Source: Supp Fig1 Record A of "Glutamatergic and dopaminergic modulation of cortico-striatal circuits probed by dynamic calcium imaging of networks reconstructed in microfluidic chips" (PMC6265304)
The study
The authors grow primary cortical and striatal neurons from E14 C57BL6N mouse embryos in separate chambers of a microfluidic chip. Asymmetrical micro-channels let cortical axons grow towards the striatal chamber but not the reverse. They use calcium imaging to study network activity and its response to glutamatergic and dopaminergic drugs.

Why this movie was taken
It is part of the basic description of activity in established networks, about 19 days in vitro. Cells are loaded with the calcium dye Fluo4-AM (brighter when calcium rises), shown in pseudocolour, apparently dark blue for low and yellow for high signal. Layout, following the paper's scheme: cortical chamber left, micro-channel zone in the middle, striatal chamber right. Epifluorescence, 5X, one image every 500 ms; 301 frames would be about 150 s if none were dropped. No scale bar or clock. It is unsure whether the activity is spontaneous or follows the cortical drug cocktail (bicuculline, 4-AP, nimodipine).

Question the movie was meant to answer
What calcium activity occurs in each chamber over time, and is there any relation between the two?

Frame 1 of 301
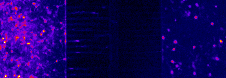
This two-part culture rebuilds the corticostriatal projection. Cortical neurons, mostly glutamatergic with some GABAergic interneurons, grow beside striatal neurons, which are mainly GABAergic medium spiny cells. Cortical axons can cross the micro-channels to excite the striatal cells, while striatal axons are hindered from returning. In other mature cortical cultures, recurrent excitation recruits many cells into shared bursts, and spikes admit calcium through voltage-gated channels and NMDA receptors. Medium spiny neurons have few excitatory connections among themselves and a hyperpolarised resting potential, so they typically depend on glutamatergic input to fire. The movie asks whether calcium rises in the striatal cells follow those in the cortex.

At this moment the cortical cells form a crowded layer, with scattered bright somata, a few very bright, over a dense mesh probably made of neurites, out-of-focus cells and some glia. Neurites, presumably cortical axons, carry Fluo-4 signal into the channels, strongest near the cortical entrance and barely detectable farther along, where thin axons hold little dye. Striatal somata are sparse and well separated, mostly of moderate signal.

One frame cannot show who is firing. Fluo-4 brightness also reflects dye loading and cell thickness, so the brightest cells may be active, heavily loaded or unhealthy, and the brighter cortex may simply be denser. This is the reference for later changes.

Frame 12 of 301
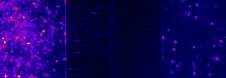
Several striatal neurons are clearing calcium, so the recording probably opened on the tail of a shared transient. Over about 5.5 s their somata dim smoothly without a new rise; one in the lower part of the chamber drops mostly in the first 2 s, while the brightest one, at the far side, fades more gradually. Pumps, exchangers and uptake into stores probably remove the calcium, with Fluo-4 buffering slowing the fall.

Presumed cortical axons in the channels dim over the same seconds, consistent with recent spiking in the projection. Cortical somata change little and the mesh dims only slightly, though dense out-of-focus signal could hide a decay there. Other striatal cells hold steady, which argues against bleaching alone.

The first frame is therefore not a resting baseline, as I had treated it. Since the onset was missed, the shared decay cannot show whether cortex led striatum.

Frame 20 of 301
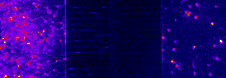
The cortical network fires a near-synchronous burst, and many striatal neurons are recruited with it. Cortical calcium jumps within one 0.5 s interval just after the previous frame, mostly across the mesh, as expected if recurrent excitation spreads spikes through many neurites at once. The brightest cortical somata barely change, so they are poor reporters of this burst. One dark soma beside a bright pair lights up only about 2 s in, a late recruit.

In the striatum, the surrounding neuropil and a few somata rise at the same first time point, then more somata join and brighten over the next second. They stay high while the cortical mesh starts to fade. This fits glutamate from cortical axons depolarising the striatal cells, with prolonged spiking or slow clearance probably sustaining somatic calcium. Several neighbours, including one that had been fading, do not respond, which argues against an illumination change.

Cortex thus nears its peak first, but 500 ms sampling cannot separate the onsets.

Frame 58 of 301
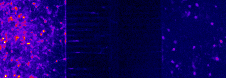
Both networks relax after the burst, and no second shared burst is evident over these 19 s. The cortical mesh loses most of its extra signal within about 2 s, as expected once spiking stops and calcium is extruded or taken into stores. The late-recruited cortical soma fades more slowly, over several seconds, so its rise was a real transient, while the brightest somata settle at their earlier level.

Striatal recovery differs between cells. A tight cluster in the upper chamber is nearly dark within 3 s, whereas other recruited neurons, including the brightest at the far side, take roughly 6 to 12 s. Differences in calcium load, buffering or residual firing could explain this.

Two cells on the channel side, one near the lower edge and one at mid-height, behave differently. They fell or stayed low through the burst, then start to brighten about 4.5 to 5 s after its onset, with cortex already quiet, and peak modestly at about 7.5 to 9 s. Late firing, store release or glia could produce this, so some striatal calcium is not locked to the cortical volley, though the burst may still have triggered it.

One channel segment near the cortical entrance becomes brighter without a network response, possibly isolated axonal spiking.

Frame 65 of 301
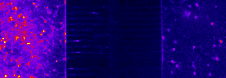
A second network burst begins, about 26 s after the first if no images were dropped. Both networks stay quiet for roughly 3 s, then calcium jumps across the cortical mesh within one 0.5 s interval, with no clear build-up. That abruptness suits recurrent excitation crossing a threshold. Synaptic depression or slow potassium currents may have held the network silent between bursts. The brightest cortical somata rise by only about a tenth, no more than the mesh around them.

The striatal neuropil rises at the same sample, as do several somata, including one in the upper far part of the chamber and one lower and nearer the channels. Others do not respond, which argues against a brighter lamp. The channel zone does brighten: most of that is a diffuse glow also present between the channels, probably light from the chambers, but the axon-bearing channels gain a little more than the gaps, consistent with spikes in the projection. The repeated pairing strengthens the case for coupling, probably through cortical axons, but this one sample does not show which side started.

The bright channel segment persists through the quiet period and gains little now, so sustained calcium or dye load is likelier than the isolated spiking I suggested.

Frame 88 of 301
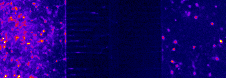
The second burst proves to be a long one: the cortical mesh stays near its peak for about 5.5 s, then partly falls, fires again about 7 s after the burst began, and sinks below its onset level by the end. Any refractory process is therefore brief or not always fully engaged. Striatal neuropil, behind cortex at the onset sample, has caught up half a second later and then follows the plateau and the second volley. The soma beside the bright pair is again recruited after the mesh and fades by the end, so late recruitment seems characteristic of it. Another soma nearby loads over several seconds and stays elevated, from slower clearance or continued firing.

Most striatal somata hold one long transient across both volleys, but the upper cluster resolves them: it builds through the plateau, dips, recovers about 1.5 s after the second volley, then dims. Counting peaks in the slower cells would miss repeated input.

The two late-rising channel-side cells also respond again. The one near the lower edge starts about 4.5 s after burst onset, while cortex is still firing, and the mid-height one about a second later, just before the second volley. Their delay is thus counted better from burst onset than from burst end, which favours a slow intracellular or glial process over release from inhibition when firing stops.

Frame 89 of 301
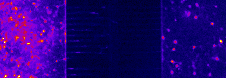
The cortex fires another network burst, about 12 s after the second began. Within one 0.5 s interval calcium rises across the mesh, most strongly in the dense part of the chamber, while the brightest somata change relatively little. The cell beside the bright pair is still low, which fits its late recruitment in earlier bursts.

The projection itself probably reports the event. The axon-bearing channels brighten, including faint stretches near the striatal entrance. The gaps between them brighten too, probably from light spilling out of the chambers, so only the small excess in the channels can be axonal. Spikes invading cortical axons probably open their calcium channels along the way.

The striatal neuropil and the entrance border rise in the same sample, and the upper cluster, which had been dimming after its response to the previous volley, gains a diffuse halo, probably from its neurites. Most striatal somata have not yet risen clearly, so input-related calcium may precede somatic firing. Axonal conduction takes far less than 500 ms, so this supports a cortical route without resolving its direction.

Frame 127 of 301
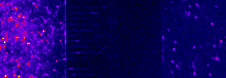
The burst ends and both networks go quiet, with no new shared event evident over the remaining seconds. Cortical mesh and channel axons lose most of their extra calcium within about 3 s, as expected when a brief volley stops. One cortical soma below the bright pair, left high by the preceding volleys, declines smoothly over roughly 8 s. This favours slow clearance over the continued firing I had offered as an alternative.

The cortical cell beside the bright pair then fires on its own: about 16 s after burst onset its calcium climbs within 2 s to much of its burst level and begins to fade, with no matching rise in the mesh or in any striatal cell. It is therefore not only a follower of network bursts, and one active neuron does not visibly engage either network.

In the striatum, the somata of the upper cluster brighten after the halo seen at onset, peak about 1.5 to 2 s in, and have largely faded by 6 s. This supports synaptic or neurite calcium preceding somatic recruitment. The bright far-side neuron again clears slowly, over more than 10 s, so its slow decay is probably a property of that cell. Other striatal somata keep falling or level off, again consistent with dependence on cortical drive. Pauses evidently vary widely, from about 5 s to at least 19 s.

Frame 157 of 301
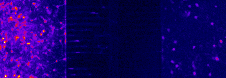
Both networks stay silent through these 15 s, extending the pause since the last burst onset to about 34 s, longer than the 26 s gap seen earlier. The cortical mesh shows no burst, the cell beside the bright pair simply finishes clearing its solitary transient over the first several seconds, and no striatal soma shows a clear new rise. A shared burst is unlikely to have been missed, because striatal somata have kept their calcium for many seconds after each one.

A few striatal cells, including one near the channels and the bright far-side neuron, dim a little further, probably finishing clearance, although slight bleaching could add to this. Most others have settled.

The cortex thus probably sits below its burst threshold, with most single spikes too small to resolve here. Such a long pause is hard to explain by synaptic depression alone; in cortical cultures with inhibition blocked, a slower cellular adaptation has been proposed to enforce silences of tens of seconds (PMC3795681), after which chance background firing may start the next burst. Striatal silence alongside it again fits dependence on cortical drive, without proving it.

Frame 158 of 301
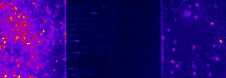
The cortex fires again after about 34 s of silence. Calcium jumps across the mesh and in many moderately bright somata within one 0.5 s interval. The preceding sample showed no ramp, so once enough cells fire together, recurrent excitation probably carries the rest.

The striatum responds in the same sample. Its neuropil and entrance border brighten, the upper cluster regains its diffuse halo, and several somata rise at once, including the far-side neuron, one in the upper far part and one low near the channels. Others, including several along the lower edge, barely change, as expected if cortical drive differs between cells.

At the previous onset most striatal somata lagged the neuropil. Their faster recruitment may reflect stronger release from terminals that recovered during the long rest, or simply an exposure taken later in the burst. Faint axonal signal near the striatal entrance again fits a cortical route, while the brightest channel segments stay steady, suggesting dye or calcium load. Which side started remains unresolved.

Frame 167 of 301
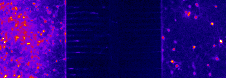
The cortical burst has become a prolonged drive, and striatal neurons are still accumulating calcium 4.5 s after onset. The cortical mesh stays close to its peak for nearly the whole interval, as it did for about 5.5 s in the burst after the 26 s gap, whereas the volleys that followed others by 5 to 7 s were brief. Continued or repeated volleys probably sustain it, perhaps because synapses recovered during the long silence. Channel axons remain visible, consistent with ongoing spiking.

Striatal somata rise in steps of different length. The one low near the channels nears its peak by about 2.5 s, while the upper cluster turns from a diffuse halo into discrete bright somata that keep brightening to the end. One lower-edge cell toward the far side climbs only from about 2.5 s and ever more steeply. Small cells at the entrance border and on the far side join, though others along the lower edge still change little. The neuropil holds almost level while these somata climb, so the cells probably integrate a steady input through repeated firing and slow clearance. The late riser near the lower edge on the channel side begins to brighten only at the very end, about 4.5 s in, as after the earlier long burst. The quick somatic rises at onset were thus only the beginning of recruitment.

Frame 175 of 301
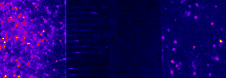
The prolonged burst is ending, and calcium is being cleared from both networks over these 4 s. The cortical mesh declines smoothly with no new volley, and the late-recruited soma beside the bright pair fades with it. The striatal neuropil and entrance border dim too, as expected when cortical drive wanes. The upper striatal cluster, still bright at the start, loses most of its signal within about 2.5 to 3 s, so its rapid clearance recurs, while the far-side neuron again falls more slowly.

The two late-rising cells on the channel side do the opposite: the one near the lower edge brightens from the start of the interval, the one at mid-height about a second later, and both are still high at the end while their neighbours decay. Measured from burst onset their delay is again about 4.5 to 5 s, as after the first two bursts that followed a pause. Because the lower cell has also risen while cortex was still firing, release from inhibition at burst end is a weaker explanation than calcium released from stores through metabotropic glutamate receptors. In striatal slices, mGluR5 and IP3 receptors drive slow calcium transients in both putative neurons and astrocytes (PMC3893197), so either cell type is possible. Striatal calcium therefore need not track cortical drive cell by cell, even when the burst probably triggers the response.

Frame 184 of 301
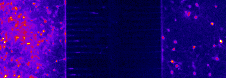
The cortex fires two more bursts about 4 s apart, the shortest interval between clear bursts so far, so the network has moved from long silence into a cluster of bursts. Calcium rises across the cortical mesh within the first 0.5 s, holds for about 2 s and falls over the next 2 s, then jumps again in the last 0.5 s, before the first rise has fully cleared. Residual calcium in terminals could aid release and restart recurrent firing; in other cortical cultures short-term facilitation has been proposed to explain bursts that come in series (PMC3795681). The late cell beside the bright pair lights up about 1 s after the first rise and stays high into the second.

Both times the striatal neuropil, entrance border and faint axonal stretches nearby brighten with the cortex, the neuropil completing a smaller share of its rise in the first sample of the first burst. The upper cluster again goes from halo to discrete somata, fades, then regains its halo. The far-side neuron and an upper far cell still carry raised calcium into the second volley.

Of the two late risers on the channel side, the lower one declines through both bursts and the mid-height one only holds its level. Their earlier rise was thus a slow transient not simply following cortical drive, which fits store release or glia better than direct synaptic firing, but does not separate them.

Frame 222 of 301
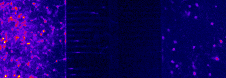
The cluster of bursts ends and both networks fall quiet, with no new shared burst evident over these 19 s. The cortical mesh sheds most of its extra calcium within about 3 s, and the striatal neuropil and entrance border darken with it. Many striatal somata are still high at 3 s. The upper cluster falls by about 6 s and the cell low near the channels by about 8 s, while the far-side neuron takes over 12 s, so each cell's clearance pattern recurs even after closely spaced volleys. Two cells in the lower chamber hold steady, which argues against bleaching as the cause of the fall.

The late-recruited cortical cell fades after the burst but fires alone again from about 13 s in, as it did in the previous long pause, and stays raised for several seconds, while the mesh and striatal somata show no matching rise. A few other cortical somata also brighten individually. This is probably their own or local firing below the network's burst threshold. Such activity in a few cells does not visibly engage the striatum, which suggests that striatal recruitment needs many cortical axons firing together.

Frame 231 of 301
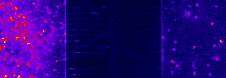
The cortex fires another network burst about 23.5 s after the last onset, ending the pause. Both networks stay quiet for about 4 s, then calcium rises across the cortical mesh in the last 0.5 s, again without a clear ramp. The late-recruited cell beside the bright pair dips and rises again on its own about 2 s before the burst, then shows no clear extra rise with the mesh. That might reflect rising local excitability, but its earlier solitary transient led to no burst, so it is no evidence that this cell acted as trigger.

The striatal neuropil and entrance border rise with the cortex, faint axonal stretches near that entrance reappear, and the upper cluster regains its halo. Somata on the far side, in the upper far part, at mid-height and low near the channels are already brighter, while several along the lower edge barely change, so cells are recruited selectively and mostly repeatably. Such prompt somatic recruitment after a rest fits recovered synaptic release, though this exposure could come up to 0.5 s after onset. Which network started is not resolved here, because both have nearly completed their rise.

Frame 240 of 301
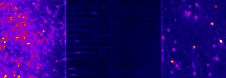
The striatal neurons keep accumulating calcium for about 4 s while the cortical burst is held. The cortical mesh stays near its peak for about 4 s and only begins to dim in the last half second, and the late-recruited cell beside the bright pair remains lit. A burst after a pause of more than 20 s has thus been prolonged for the third time, which fits sustained or repeated volleys from rested synapses, though few cases do not establish a rule.

In the striatum, the far-side, upper far and low channel-side neurons brighten mainly within the first 1.5 s, then creep up to their peak. The upper cluster changes from a halo to discrete somata within that time, peaks about 3.5 s in and is starting to fade by the end, while a small cell in the upper far corner is still near its peak. Neuropil and entrance border stay high and dip only at the close, so somatic calcium again integrates a steady input, probably through repeated firing and slow clearance.

Of the two late risers, the one near the lower edge is only just beginning to climb, about 4.5 s after onset as before, and the mid-height one is still low.

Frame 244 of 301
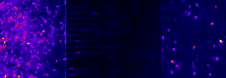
The prolonged burst is ending, and both networks are clearing calcium. The cortical mesh fades gradually over the first 1.5 s with no new volley, and the striatal neuropil fades with it, as expected when cortical drive wanes. The sharper drop in the last 0.5 s also dims the steady brightest cortical somata and roughly halves the signal in the cell-free spaces between channels, so most of it is probably weaker illumination or lost background light, not faster clearance.

The upper striatal cluster loses about half of its extra signal before that drop, repeating its rapid clearance, while the far-side and low channel-side neurons stay bright.

The late riser near the lower edge, on the channel side, climbs throughout as its neighbours decay, from about 4.5 to 5 s after burst onset and despite the general dimming. This matches its delay after earlier bursts that followed a pause, which makes it a reproducible response; store release and glia remain the leading possibilities, and disinhibition is less likely given the fixed delay from onset. The mid-height late riser gains only slightly, so its response is still weak.

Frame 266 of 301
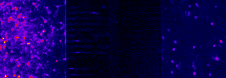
Both networks recover from the prolonged burst, with no new shared burst evident over these 11 s. The cortical mesh loses its remaining extra calcium within about 3.5 s and then holds steady, as expected once the volleys stop. The cell beside the bright pair again fires alone, rising about 6 s in and peaking 2 to 3 s later without a mesh or striatal response.

The striatal neurons clear calcium at their own pace again. The upper far cell and the one low near the channels fall mainly within the first 3.5 s, whereas the far-side neuron is still declining at the end, without any renewed cortical drive. Because that slow fall follows even a long burst, clearance or buffering in that cell explains it better than continuing input.

The late riser near the lower edge keeps climbing for about 1.5 s, holds its peak for some 2 s and then fades over about 5 s. The mid-height one brightens slowly, peaks about 5.5 s in and stays slightly raised while its neighbours dim. The overall light level does not recover during this time, so both are real late responses, weaker than after the previous two long bursts. Neuronal and glial origins remain unseparated.

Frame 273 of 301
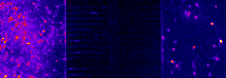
The cortex starts another network burst, about 18 s after the last, and here the two chambers can be compared partway through the rise. In the first 0.5 s sample the cortical mesh has made about 43% of its jump, evenly across the chamber, while striatal neuropil and the entrance border have made about 30%; in the next, both are near their peak. Cortex was likewise ahead at most earlier onsets that were caught partway. This modest but repeated head start, perhaps a tenth of a second, supports drive from cortex to striatum through its axons, although a slower calcium signal in thin striatal neurites could look the same. No sample shows cortex rising with the striatum still at rest.

The cell beside the bright pair, still carrying some calcium from its solitary transient, brightens about 1 to 2 s into the burst, again a follower. The striatal far-side, upper far and low channel-side neurons load within about 2 s, and the upper cluster turns from halo to somata. The mid-height late riser does not rise, so its calcium again departs from cortical drive.

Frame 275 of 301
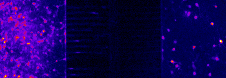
The cortical burst is already subsiding, and the striatal input signal falls with it. Over this 1 s, calcium declines across the cortical mesh in both samples with no new volley, probably because recurrent firing has stopped or dropped sharply while pumps and exchangers clear the load. The brightest cortical somata dim by only a few per cent, so a weaker lamp cannot explain the fall. The late-recruited cell beside the bright pair stays lit, as expected for a soma that joins late and clears more slowly than thin neurites.

The striatal neuropil and entrance border dim over the same two samples, while the far-side, upper far and low channel-side somata stay near their peak, and the upper cluster is beginning to dim. One lower-edge cell toward the far side reaches its own delayed peak only now. Somatic calcium thus again outlasts the presumed input.

This burst held its plateau for about 3 s, against roughly 5 s for the three that began about 23, 26 and 34 s after the previous burst. That fits burst length depending on synaptic recovery, but there are still few cases.

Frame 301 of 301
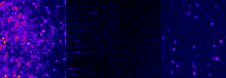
Both networks recover over these last 13 s, with no new shared burst evident. The cortical mesh loses most of its extra calcium within about 2 s and settles by 4.5 s. The late-recruited cell beside the bright pair fades over about 4 s, more slowly than the mesh, which fits the slower somatic clearance I suggested; it then fires once more alone, about 6.5 s in, with no network response.

The upper striatal cluster again clears within about 2 s. The upper far and low channel-side neurons take roughly 4.5 s or more, and the far-side neuron over 10 s, keeping each cell's usual order.

The late riser near the lower edge starts to brighten about 4.5 s after burst onset and peaks within another 4 s; the mid-height one rises only faintly. The lower cell has now shown nearly the same delay after five bursts lasting 3 to 5.5 s. A delay fixed to onset and not to burst end favours a slow process such as store release, in a neuron or a glial cell, over disinhibition.

Overall, striatal transients accompany every cortical burst, with cortex usually further into its rise in the first sample. This supports axonal drive, but without blocking cortical activity causality stays unproven.

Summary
This culture behaves as a bursting cortical network coupled to a striatal network that fires mainly with it. The recording opens on the tail of a shared transient. Cortical calcium then jumps near-synchronously across the mesh at about 6, 32, 39, 44, 78.5, 87.5, 91.5, 115 and 133 s, with 4 to 34.5 s between onsets. Recurrent excitation probably spreads each burst, and synaptic depression or potassium currents may help end it. Striatal neuropil brightens in the same sample. Some somata rise with it, while others, such as the upper cluster, load later. The channels brighten slightly more than the gaps between them at every burst, which fits spikes in the axons.

Bursts that start more than 20 s after the previous one (32, 78.5 and 115 s) stay near peak for about 5 s, and striatal cells load calcium throughout. The cortical mesh recovers in about 3 s, but striatal somata take 2 to more than 10 s, each at a characteristic pace. Some barely respond.

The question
Cortex shows abrupt, network-wide bursts; the striatum shows transients in selected cells that load and clear more slowly. The movie answers clearly that the two are related: all nine cortical bursts have a striatal rise (frames 13, 65, 79, 89, 158, 176, 184, 231, 267), and no network-wide striatal event occurs during cortical silence. Solitary firing of one cortical cell (frames 121, 210, 257, 289) has no striatal counterpart.

It answers direction only partly. At eight of nine onsets cortex has completed a larger share of its rise than striatal neuropil in the first sample (for example about 78% against 56% at frame 65), and never a smaller share. This suggests a cortical lead of perhaps 0.1 s, though slower striatal calcium kinetics could mimic it. In a similar two-compartment culture, cutting the connection greatly reduced striatal activity with little effect on cortex (PMC4403293); here causality is untested. The movie cannot tell spontaneous from drug-evoked bursting.

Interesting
Two striatal cells on the channel side brighten late while their neighbours peak or decay. The lower one starts about 4.5 to 5 s after onset in five bursts (onsets 13, 65, 158, 231, 267), whether the burst lasts 3 or 5.5 s, once while cortex is still firing; the mid-height one is similar but weaker in the last two. A delay fixed to onset favours store release or astrocytes over disinhibition at burst end. The pattern is fairly sure, the cell type unknown. Post-hoc NeuN and GFAP staining, with mGluR5 blockers, would separate these.

Bursts starting about 23, 26 and 34 s after the previous one lasted about 5 s, one after 18 s about 3 s, and those after 4 to 9 s about 2 s or less. Recovery from synaptic depression or adaptation could set burst length. Confidence is moderate with so few cases; optogenetic triggering at set intervals would test it.

The upper striatal cluster repeatedly shows a diffuse halo before discrete somata (frames 65, 89, 158, 231), suggesting that neurite or terminal calcium precedes somatic firing. I am fairly sure of the sequence, not its source. Faster imaging with GCaMP restricted to cortical axons or striatal neurons, with AMPA and NMDA blockers, would test it.

